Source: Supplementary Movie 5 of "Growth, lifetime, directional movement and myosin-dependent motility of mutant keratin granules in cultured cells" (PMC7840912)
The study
The authors film MCF-7 human mammary adenocarcinoma cells that stably produce EYFP-K14R125C, a yellow-fluorescent keratin 14 carrying a mutation that causes the blistering skin disease epidermolysis bullosa simplex. The mutant keratin forms cytoplasmic granules. The authors track single granules automatically and measure their properties.

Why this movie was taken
It is part of the basic description of single granules; no drug treatment is mentioned. Top panel: EYFP fluorescence in inverse presentation (darker = more fluorescent). The magenta line is the track of one granule chosen because it did not fuse with others; green circles mark other automatically detected granules nearby. Thin grey lines are probably their tracks (not stated). The cell periphery should be at left, judging from the related Movie 3. Bottom panel: graph for the brightness of the magenta-track granule against time, no numbers on the axes. One frame per 20 s; printed clock 00:00 to 30:40 min. Scale bar 1 µm.

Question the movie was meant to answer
Does the fluorescence of a single granule change while it is tracked, and if so, how and when?

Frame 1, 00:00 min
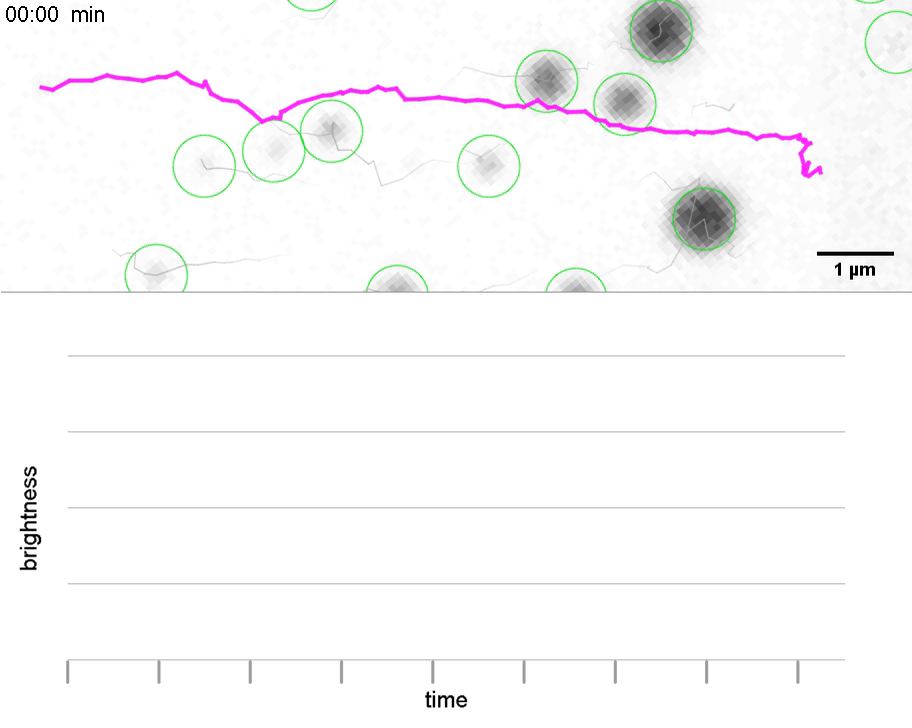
These MCF-7 cells are making a keratin that cannot build a normal network. Keratin 14 is a type I keratin that must pair with a type II partner, here probably the cells' own keratin 8, and the pairs assemble into filaments that help epithelial cells resist mechanical stress. R125C alters a conserved site at the start of the rod domain, and the mutant protein collects in granules instead. Earlier live imaging of such mutants showed granules arising near the cell edge, drifting inward with actin-dependent transport, growing, and often disassembling into soluble subunits that can be reused. EYFP reports how much labelled mutant keratin each granule holds, so following one granule that never fuses tests whether it gains or loses protein by exchange with the soluble pool.

At this moment the cytoplasm already holds granules with very different keratin loads. Those toward the presumed periphery are faint, while the heaviest lie farther inward, a gradient that fits growth during inward travel but cannot prove it from one frame. The chosen granule is not yet evident at the peripheral end of its pre-drawn path, and its brightness graph is empty. That path spans about 10 µm and ends in a tight tangle at its inner end, suggesting directed transport and then local wandering, if the granule travels inward.

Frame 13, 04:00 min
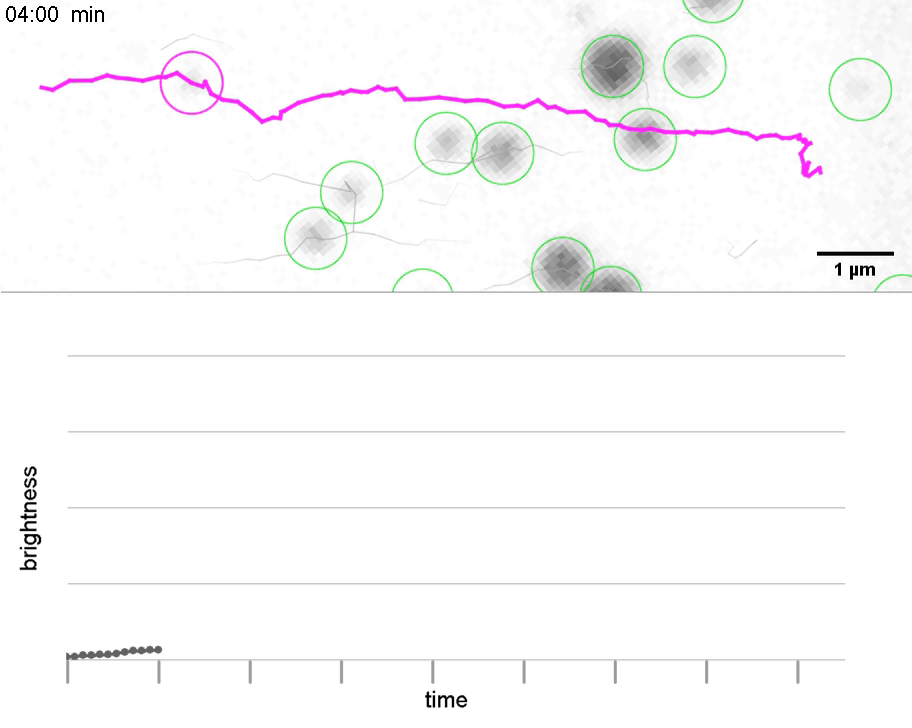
A newly detectable granule is now travelling inward from the presumed periphery and slowly taking up keratin. It covers about 2 µm in under four minutes, roughly 0.5 µm/min, which confirms the direction assumed earlier. Its EYFP signal rises from almost nothing in a shallow, continuous climb without a jump, as expected if soluble mutant keratin is added little by little. Coming into focus could contribute, but other granules behave similarly. One ahead of it moves inward at nearly the same speed and gains signal. This shared drift is slow and suits the actin-dependent transport known from other work, although actin is unlabelled here.

Farther inward, one of the heaviest granules loses signal steadily from the start and becomes undetectable between about 03:20 and 04:00, while moving only about 0.7 µm. Its outline shrinks as it dims, where defocus would spread it, so it probably disassembles and releases subunits. Granules at different stages therefore gain and lose keratin side by side, so heavy loading is not a stable endpoint.

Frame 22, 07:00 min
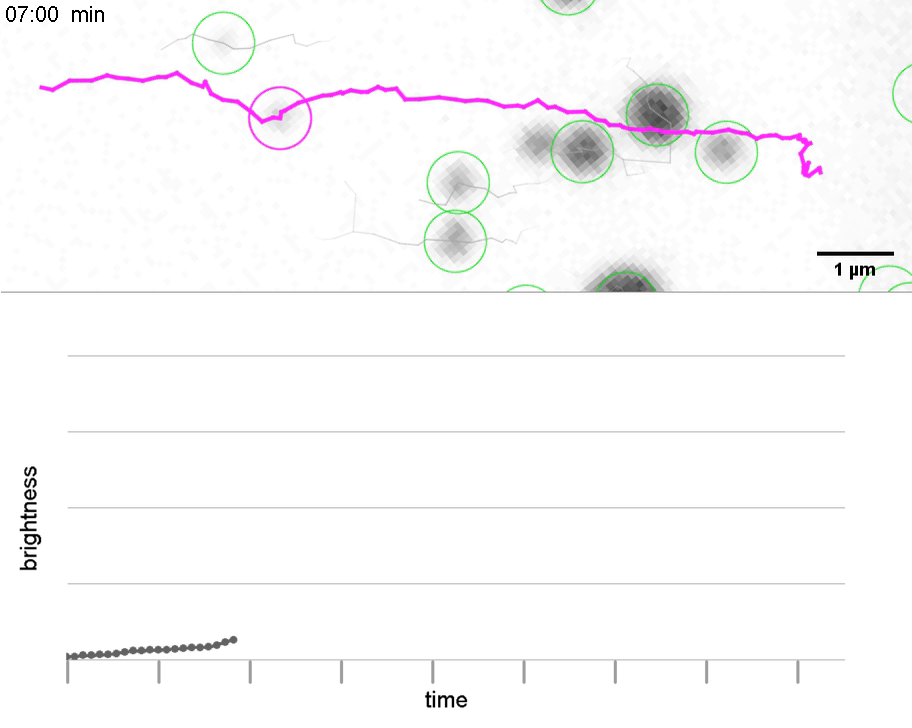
The followed granule keeps taking up keratin as it moves inward, now probably a little faster. It covers about 1.2 µm in three minutes, close to its earlier speed. Its EYFP signal roughly doubles from a very low value, and the curve steepens slightly in the last minute without a jump. No neighbour touches it, so soluble subunits remain the likely source, though focus could add to so small a change. A second faint granule becomes detectable near the periphery by 05:20 and follows the same inward course, so new granules keep arising there.

Farther inward, two heavy granules become one large body between 04:00 and 04:40 and stay together. This is probably fusion, which adds keratin in one step, unlike the smooth gain of the tracked granule; close overlap is possible because the field edge cuts them off. Meanwhile a granule that has been losing signal since the start fades away by about 05:20, probably by disassembly. At 00:00 it held nearly as much EYFP as the granule beside it, which has since about doubled. Similar starting loads can therefore lead to opposite fates, so keratin load alone does not decide which granule dissolves.

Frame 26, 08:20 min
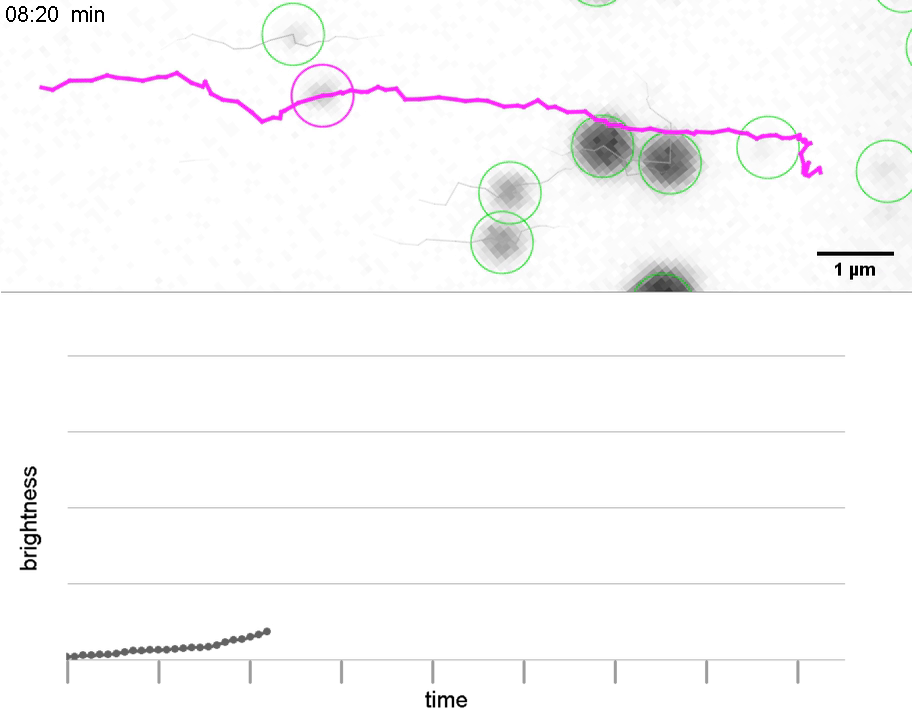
Two neighbouring granules merge while the followed granule continues to load gradually without contact. Inward of it, a lighter granule and a heavier one already lie side by side at 07:00. By 07:20 they form a single elongated body, which rounds up and becomes denser over the next minute. This fusion, fully in view, makes the earlier one at the field edge more credible. The merged granule then lies close to another heavy granule but stays distinct, so proximity alone has not yet led to fusion.

The followed granule almost pauses until about 07:40, then covers roughly 0.5 µm in 40 s. Its peripheral neighbour keeps moving during the pause, which suggests that transport engages granules individually as well as carrying them in a shared flow. EYFP rises about 40% without a jump, consistent with continued subunit addition.

Farther inward, another granule fades almost completely while still drifting inward. Its gradual loss probably reflects disassembly, though leaving focus is possible.

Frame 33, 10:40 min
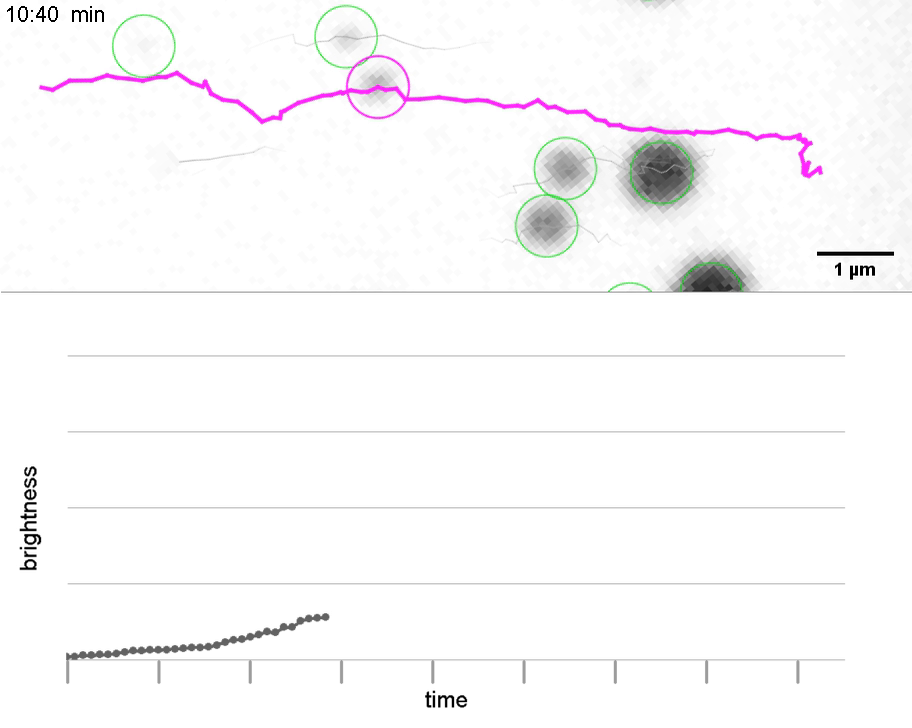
The two heavy granules that still lay side by side at 08:20 now fuse, so their separation was only a brief stage before coalescence. By 08:40 they form one elongated body, which becomes nearly round by about 09:20 and then drifts slowly inward. Such quick rounding suggests soft, deformable material that can rearrange, although blur limits how well shape can be read. Contact is not enough to predict fusion, however: the two lighter granules just peripheral to them travel inward together but end slightly farther apart.

The followed granule still grows without fusion. Its EYFP signal rises about 50% in small, uneven increments and levels off over the last 40 s, too briefly to say uptake has stopped. It moves about 0.7 µm, near 0.3 µm/min, and a neighbour keeps pace without touching it. Another faint granule is detected toward the periphery by 10:00, while the faint inner granule fades from detection, probably by disassembly. Birth, growth and loss thus continue together.

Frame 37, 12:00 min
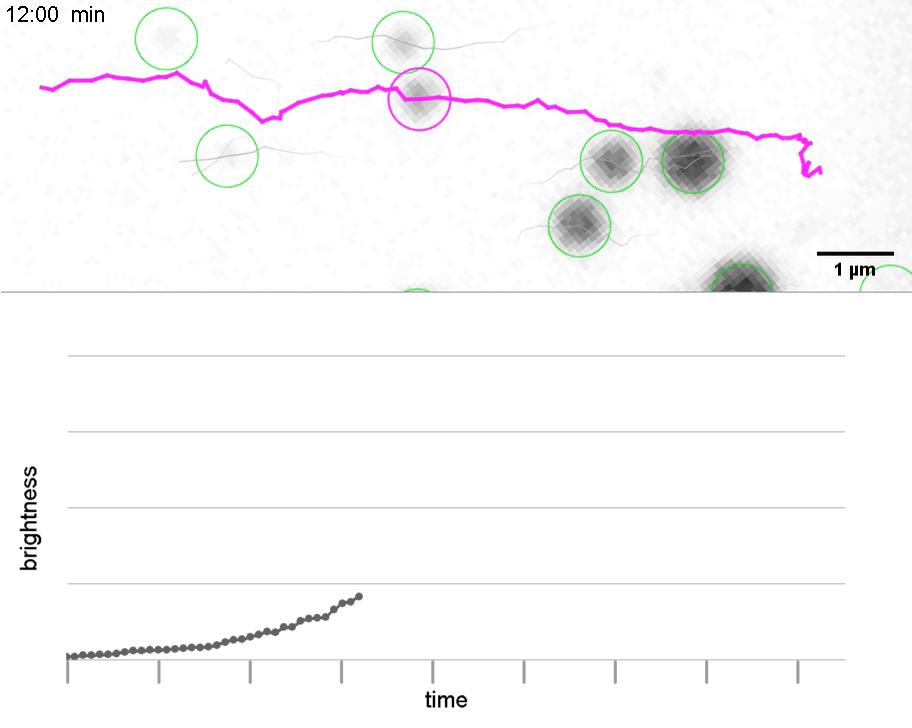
The followed granule resumes loading, so its brief levelling off was no lasting stop in uptake. EYFP rises by nearly half in 80 s, in small steps and without contact with any neighbour. The same amount earlier took several minutes, so net gain is speeding up; a growing granule may offer subunits more binding sites, but soluble-pool size or focus could contribute. Its inward travel is steady, about 0.6 µm or 0.4 µm/min. The neighbour alongside moves a little faster, yet they do not touch.

Another very faint granule is detected toward the periphery at 11:00 and covers about 0.6 µm in the next minute, so transport takes hold while keratin load is still tiny. Farther inward, the two lighter granules gain some signal and continue to separate. One of them closes on the heavy fused granule, which itself drifts inward; they remain distinct. Such unequal speeds within a common inward flow probably set which granules meet.

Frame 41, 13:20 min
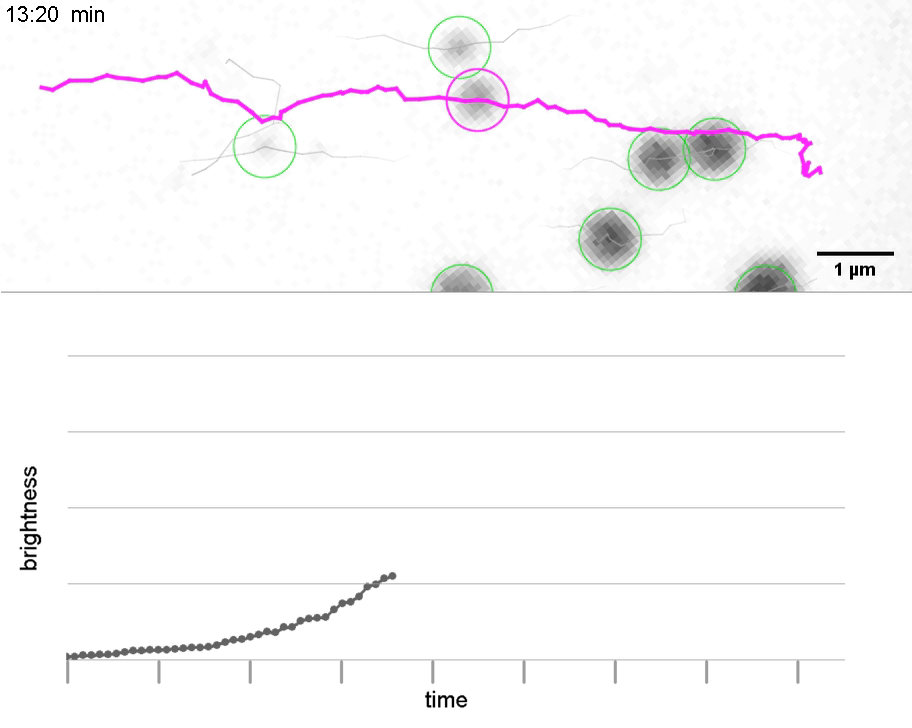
The followed granule keeps adding keratin while transport carries it inward a little faster, about 0.75 µm in 80 s or nearly 0.6 µm/min. Its EYFP rises by about a third in small steps. The neighbour alongside keeps pace at an almost constant distance, so the gain still cannot come from fusion and fits addition of soluble subunits, with focus a lesser possibility.

Farther inward, the lighter granule travels about twice as fast as the fused heavy one and closes the gap from roughly 1 to 0.7 µm. Their edges now meet, but two separate bodies remain, so this is contact without fusion so far. The heavy granule has become smaller and weaker as the lighter one gained signal. It is probably losing subunits, although a focus shift could mimic this; fusion does not guarantee continued growth.

One very faint peripheral granule drops out of detection by 13:00, so a new granule may dissolve early, or it may simply lie at the detection limit.

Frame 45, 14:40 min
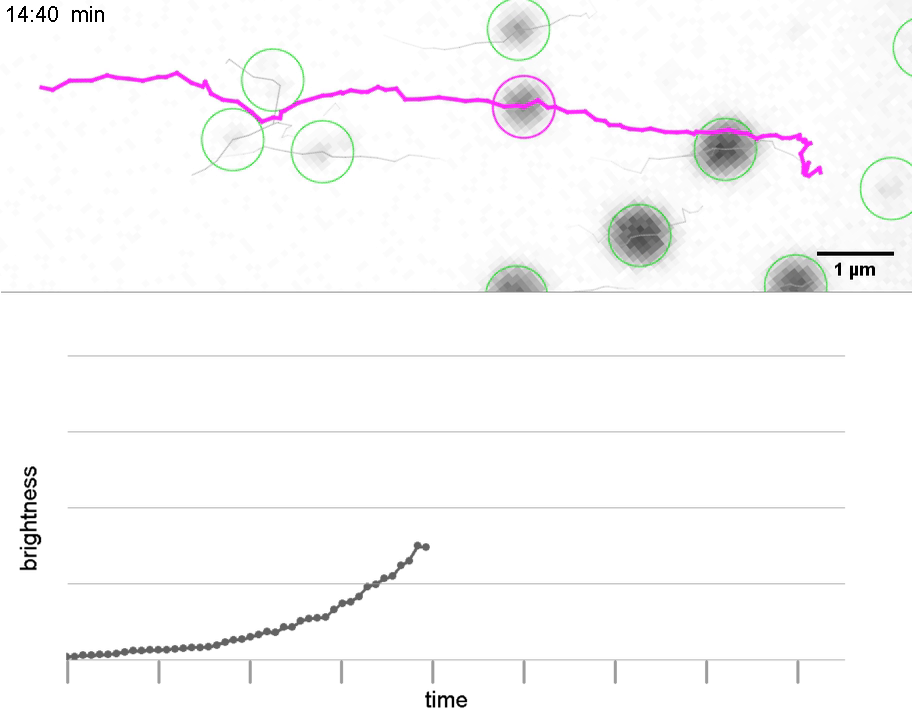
The contact seen at 13:20 now becomes fusion, so touching was again only a brief stage before coalescence. By 13:40 the faster granule and the weakening heavy one form a single elongated body, which shortens over the next 20-40 s and is nearly round by 14:40. This repeated rounding strengthens the case for soft, rearrangeable granules. The other heavy granule nearby gains some signal without visible contact, so heavy granules can probably still load too.

The followed granule adds about a third more EYFP while travelling 0.6 µm inward. One step at 14:20 is slightly larger and the last point is flat, but nothing touches the granule. Its neighbour actually veers off, from about 0.7 to 1 µm away, which further favours subunit uptake over fusion.

Toward the periphery, two very faint granules are detected at 13:40 and soon move inward. Faint granules also become detectable at the inner edge, possibly formed there, brought into focus, or remnants of disassembly.

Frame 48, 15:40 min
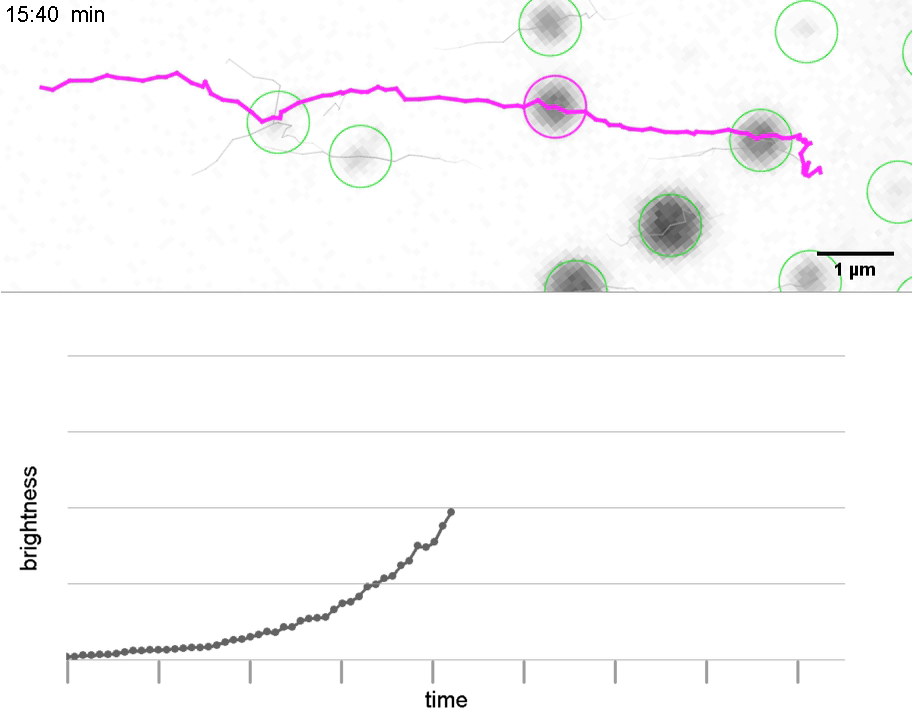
Loading and unloading now run side by side among closely spaced granules. The followed granule adds about 30% more EYFP in one minute, mostly in two large steps at the end, so the flat point at 14:40 was no plateau. It travels about 0.4 µm inward while its neighbour keeps pace about 1 µm away; without contact, soluble subunits remain the likely source.

Farther inward, the heavy granule ahead on the same path clearly fades, and the one near the inner field edge loses much of its signal, although it stays in view. Both are probably disassembling. A heavy granule slightly more peripheral holds or gains signal, so bleaching or a uniform focus change cannot easily explain the difference. Perhaps granules switch from net uptake to net loss farther inward or with age.

Toward the periphery, two faint granules approach each other until 15:00. Only one is detected from 15:20, yet the other stays faintly visible a little ahead of it, so they have not fused. Nearby, a light granule and an even fainter, undetected body just ahead of it touch and form a two-lobed mass, probably the start of fusion between very small granules.

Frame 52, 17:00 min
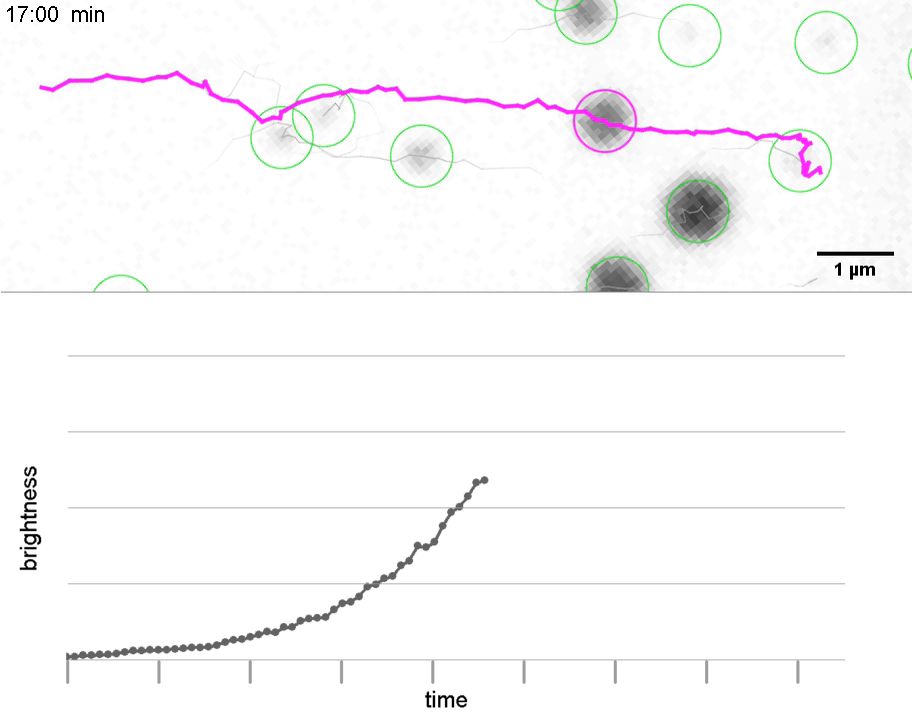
The heavy granule ahead on the followed granule's path now almost completely disappears, so the fading seen at 15:40 continues to a nearly total loss. Its EYFP falls by similar amounts every 20 s until only a trace is left at 17:00, and its outline shrinks as it dims. The faint remnant drifts roughly 0.6 µm inward, so transport persists as it dissolves. The weakened granule near the inner field edge drops out of detection after 16:20. The large granule between them stays dense, which argues against bleaching or a uniform focus shift. Disassembly is the likeliest cause, perhaps favoured by local conditions farther inward, but not imposed on every granule there.

The followed granule still loads, gaining about 20% in 80 s, though the last point is nearly flat. It travels about 0.7 µm inward while its neighbour moves off to about 1.4 µm, so fusion remains excluded. Subunits released nearby could be reused, but this cannot be seen.

Toward the periphery, the two-lobed light granule becomes one compact body by 16:20 and moves about 0.6 µm/min, so fusion supplies part of its gain. The faint granule that escaped detection is detected again at 17:00, just ahead of its former partner, which barely moves yet gains slightly; loading does not require fast transport.

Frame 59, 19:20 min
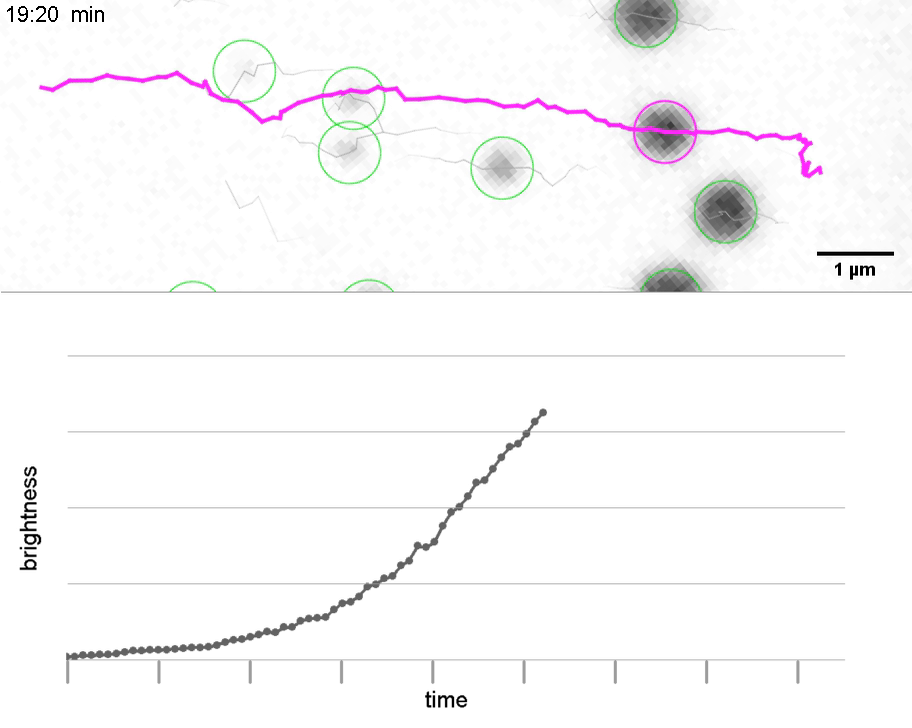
The followed granule keeps adding keratin, but its growth is no longer accelerating. EYFP rises by nearly 40% in 140 s in similar small steps, so net gain has been roughly constant since about 15:00 and the relative growth rate has fallen. Probably uptake is now limited by subunit supply or accessible surface, or partly offset by release. Transport continues at about 0.35 µm/min. The neighbour alongside keeps pace about 1.5 µm away and gains signal itself, again without touching the followed granule.

Just inward, the large granule shrinks and weakens modestly while moving at about half that speed, so the gap narrows from 1.7 to 1.3 µm. It may be starting to disassemble, although the opposite changes nearby could also reflect different focal heights. The remnant of the dissolved heavy granule drops out of detection by 17:20, completing its loss. Three other very faint bodies follow between 17:40 and 18:40, but one of them stays visible and by 19:20 lies against the neighbour alongside, so lost detection does not always mean dissolution.

Toward the periphery, another faint granule is detected at 18:00 and drifts inward, and a more advanced one gains signal over about 1 µm of travel.

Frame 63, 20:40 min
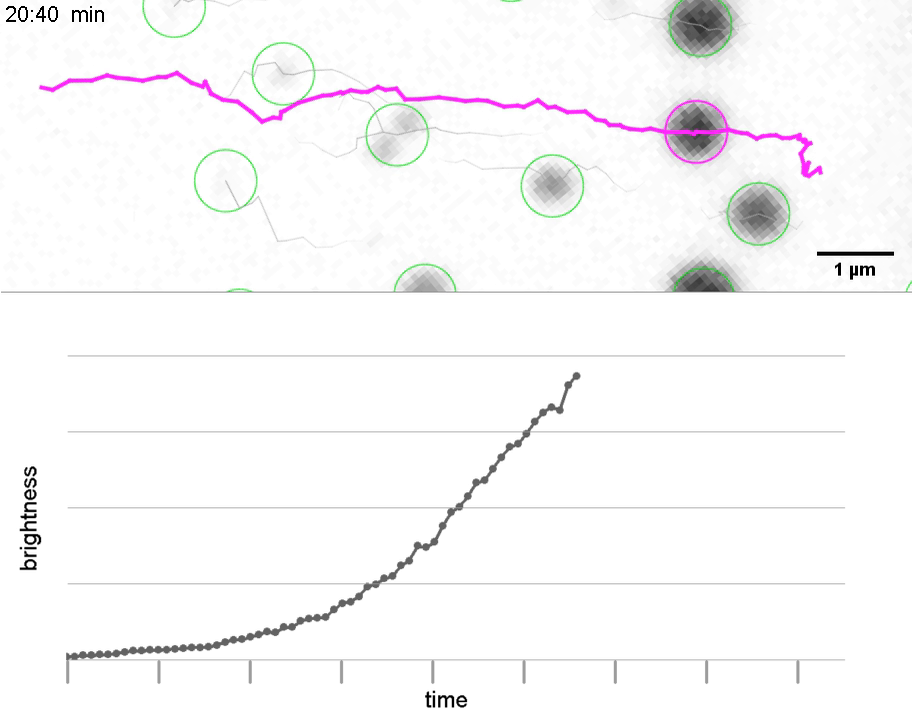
The followed granule still gains keratin at about the recent average rate, but less evenly. EYFP rises about 14% in 80 s: it stalls until 20:00, jumps about 10% by 20:20, then climbs again. No granule touches it, so fusion does not explain the jump; a brief focus or measurement fluctuation is more likely than a burst of subunit uptake. It travels about 0.4 µm inward.

The large granule just ahead loses more signal and shrinks, strengthening the case for disassembly begun by 19:20. It now moves as fast as the followed granule, so their gap stays near 1.3 µm. Nearby granules remain dense or gain signal, which argues against bleaching or a uniform focus shift.

Toward the periphery, two light granules converge from about 0.7 to 0.5 µm. Only one detection remains from 20:20, yet two bodies are still visible: contact, perhaps early fusion. The missing detection alone therefore does not prove a merger. Two very faint granules become detectable by 20:40, replenishing the peripheral population.

